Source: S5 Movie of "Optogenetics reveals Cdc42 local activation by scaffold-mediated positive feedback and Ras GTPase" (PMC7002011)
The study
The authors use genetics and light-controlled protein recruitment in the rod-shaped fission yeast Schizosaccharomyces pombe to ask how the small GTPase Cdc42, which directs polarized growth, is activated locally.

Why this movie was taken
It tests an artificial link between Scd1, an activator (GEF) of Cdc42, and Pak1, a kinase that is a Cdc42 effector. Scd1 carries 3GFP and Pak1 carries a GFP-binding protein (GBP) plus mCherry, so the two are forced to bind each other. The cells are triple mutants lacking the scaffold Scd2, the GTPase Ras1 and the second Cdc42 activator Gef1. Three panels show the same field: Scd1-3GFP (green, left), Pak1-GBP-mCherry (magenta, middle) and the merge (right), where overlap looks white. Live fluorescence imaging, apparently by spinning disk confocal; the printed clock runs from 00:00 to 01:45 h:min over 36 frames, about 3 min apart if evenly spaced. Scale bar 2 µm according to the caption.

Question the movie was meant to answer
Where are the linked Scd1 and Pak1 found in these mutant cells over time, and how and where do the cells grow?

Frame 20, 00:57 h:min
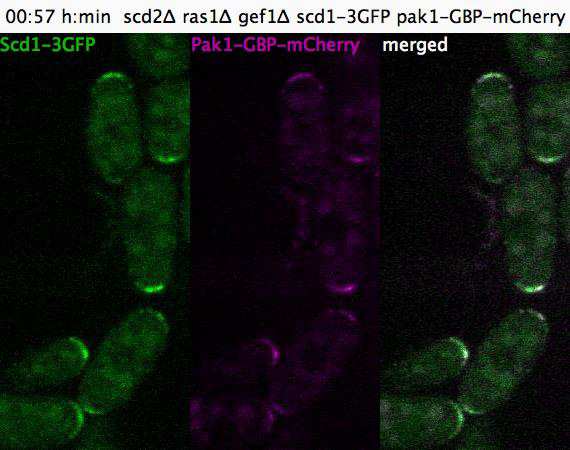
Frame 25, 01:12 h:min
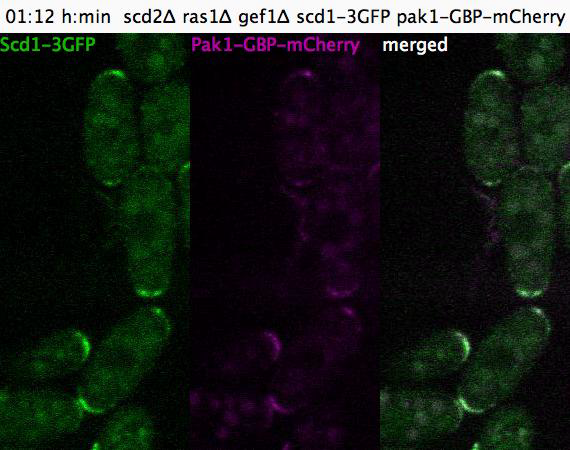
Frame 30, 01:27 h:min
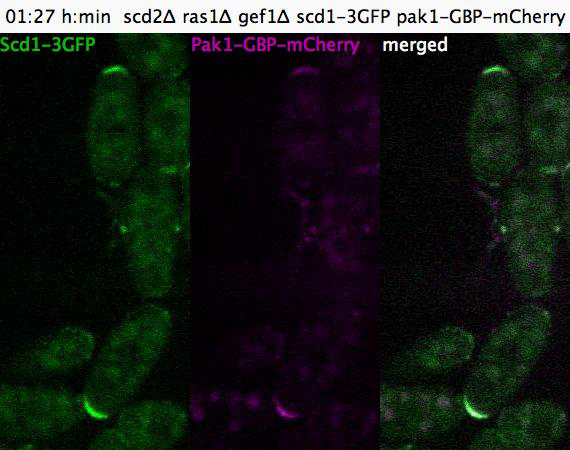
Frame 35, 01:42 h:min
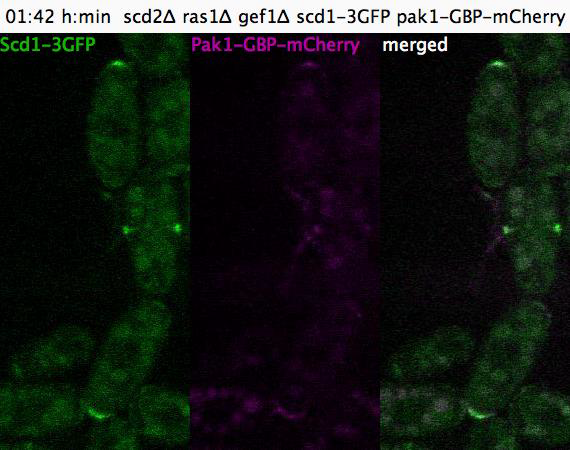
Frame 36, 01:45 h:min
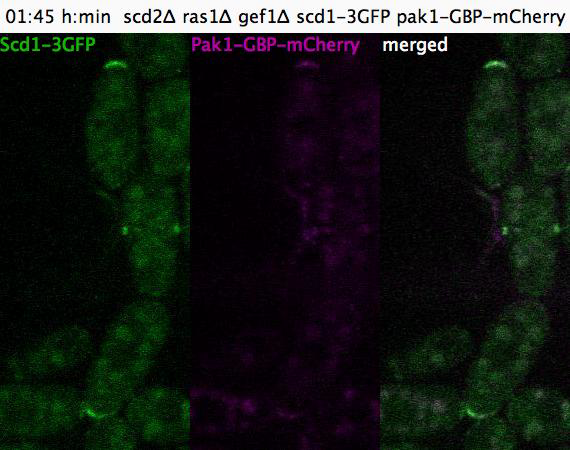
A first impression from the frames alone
Scd1 reaches a probable division site without Scd2 or Gef1, with little visible Pak1. Seen: Scd1 appears on one flank at 01:24, then as a facing pair from 01:27 to 01:45. The spots look Scd1-rich in the merge, whereas polar caps look evenly mixed; a faint Pak1 dot is visible at the flank away from the external strands. Known: Gef1 normally reaches the ring before Scd1 and helps bring Scd1 there through Scd2, and both are absent here. Inference: another ring-associated route recruits Scd1, or the forced link carries it there while part of the Scd1 stays unbound. The site may therefore run on a different Scd1:Pak1 ratio from the poles. mCherry fading makes this uncertain.

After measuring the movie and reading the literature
Linked Scd1 and Pak1 at probable division ring
In one fission yeast cell lacking Scd2, Ras1 and Gef1, the polarity activator Scd1, artificially tied to the kinase Pak1, leaves the cell's lower end and appears minutes later at what is very probably its division ring, with a weaker but measurable Pak1 signal there, as might be expected because Pak1 normally goes to the ring.

A dividing fission yeast cell moves its growth machinery from its ends to a ring at its middle. The question was whether the activator Scd1 makes that move without Scd2, Gef1 and Ras1, and whether it arrives without Pak1, to which it is artificially tied. Everything here rests on one cell. There is no ring marker, no cell without the bridge and no GFP-only control, so cause is untested.

The Scd1 part of the sighting holds. A spot appears on the right flank at 01:24, and a facing pair is present in all seven frames from 01:27 to the end, far above cytoplasmic variation and absent from those coordinates before. The cell's lower Scd1 cap, already declining unevenly for about 20 minutes, falls to about 10 grey levels as the spots form. That is how cells switch from tip growth to division. The spots stay about 51 pixels apart and never constrict, so a ring is inferred, not shown. In S1, facing Gef1/CRIB spots of the same geometry do develop into a septum bar.

The Pak1 part needs correcting. Pak1 is dim by eye but measurable: at the clean right flank, mCherry is 14-29 units above background in seven of seven frames, against a mean of 0.3 and maximum of 9.1 at 133 off-spot points. The left dot is contaminated by nearby strands and was absent at frame 29. Bleed-through from GFP is not ruled out, though some GFP-bright objects carry much less red.

Is the ring poorer in Pak1 than the poles? The spots have 0.67-0.86 times the mCherry/GFP ratio of one neighbouring cell's cap. That is weak evidence. The cap's own ratio falls over the same frames, the central cell's last cap ratios overlap the spots, and harsh compression would depress small spots.

The simplest mechanism needs no new route. Pak1 normally leaves tips and goes to the ring shortly after it forms (PMC10517346; PMC10005788), so Scd1 bound to it may go too. A bridge that replaces Scd2 would then bypass the Gef1-Scd2 pathway described for Scd1 at the ring (PMC8228308). Scd1 could equally arrive separately; nothing here decides.

The source paper uses the movie for bipolar growth, and the figures I viewed concern tips. I found no mention of a ring in this strain. The event appears unreported but is an expected extension of known Pak1 behaviour. A decisive test would compare ring and tip ratios within fresh cells carrying a ring marker, and bridge Scd1 to a Pak1 that cannot reach the ring.

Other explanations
(1) A ring route recruits Scd1 independently of Scd2, Gef1, Ras1 and Pak1. For: lower Pak1:Scd1 ratio at spots. Against: Pak1 signal present; the unbridged triple mutant is lethal in the source, so the key control does not exist there. About 20%, may coexist with the main route. 
(2) Bridged Pak1 binds residual Cdc42-GTP at the ring and holds Scd1 there (feedback): a variant of the main explanation, not separable here. 
(3) The apparent ratio difference is mainly bleaching, compression, small size and noise. For: cap ratios fall with time, the cell's last cap ratios overlap the spots, and harsh compression would depress the right spot. Against: moderate compression keeps most of the signal. About 60% as main cause of the ratio gap. 
(4) GFP bleed-through makes the mCherry dot. For: no GFP-only control, and late ratios (spot 0.18 at frame 35, cap 0.24 at frame 36) come close to any such floor. Against: some GFP-bright small objects have R/G of only 0.02-0.12 (for example G 79.5, R 9.3 in frame 27), which predicts about 8 or less at the right spot, below the 14-29 seen; but those objects also suffer compression and neighbouring-cap background. About 15%. 
(5) Spots are debris, a neighbour or non-ring cortical puncta. Against: paired, fixed, midcell, tied to cap loss. About 6%.

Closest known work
PMC10517346 (opened), nearest: Shk1/Pak1 is lost from tips and appears at the division site shortly after ring formation. Same tip-to-ring switch; no Scd1, no bridge, no triple mutant. 
PMC10005788 (opened): Pak1-GFP at poles and contractile ring; no Scd1. 
PMC8228308 (review, opened): Gef1 reaches the ring before Scd1 and promotes Scd1 there through Scd2; here both are missing but a forced bridge is present. 
PMC6080602 (opened): says Scd1 and Gef1 localize to the midzone in cytokinesis. Hirota 2003 and Wei 2016 (PMC4831878), cited there, were not opened, so whether Scd1 still reaches the ring in gef1Δ or scd2Δ alone was not checked. 
PMC7002011 (source, opened). 
Left as new: one cell in which bridged Scd1 is at a probable ring with Scd2, Gef1 and Ras1 all absent.

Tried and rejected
Thresholded-object ratios scattered widely for small objects (about 0.02-0.67), so fixed apertures were used. The 'top cap' aperture was largely cropped off the measured area and is not used as a reference. The horizontal line at right (frames 22-32) and the short bar in the lower-left cell (frames 34-35) might be division sites or cell contacts; identity unclear, not counted as repeats or as counter-examples. Ring constriction and septum formation could not be tested because the movie ends.

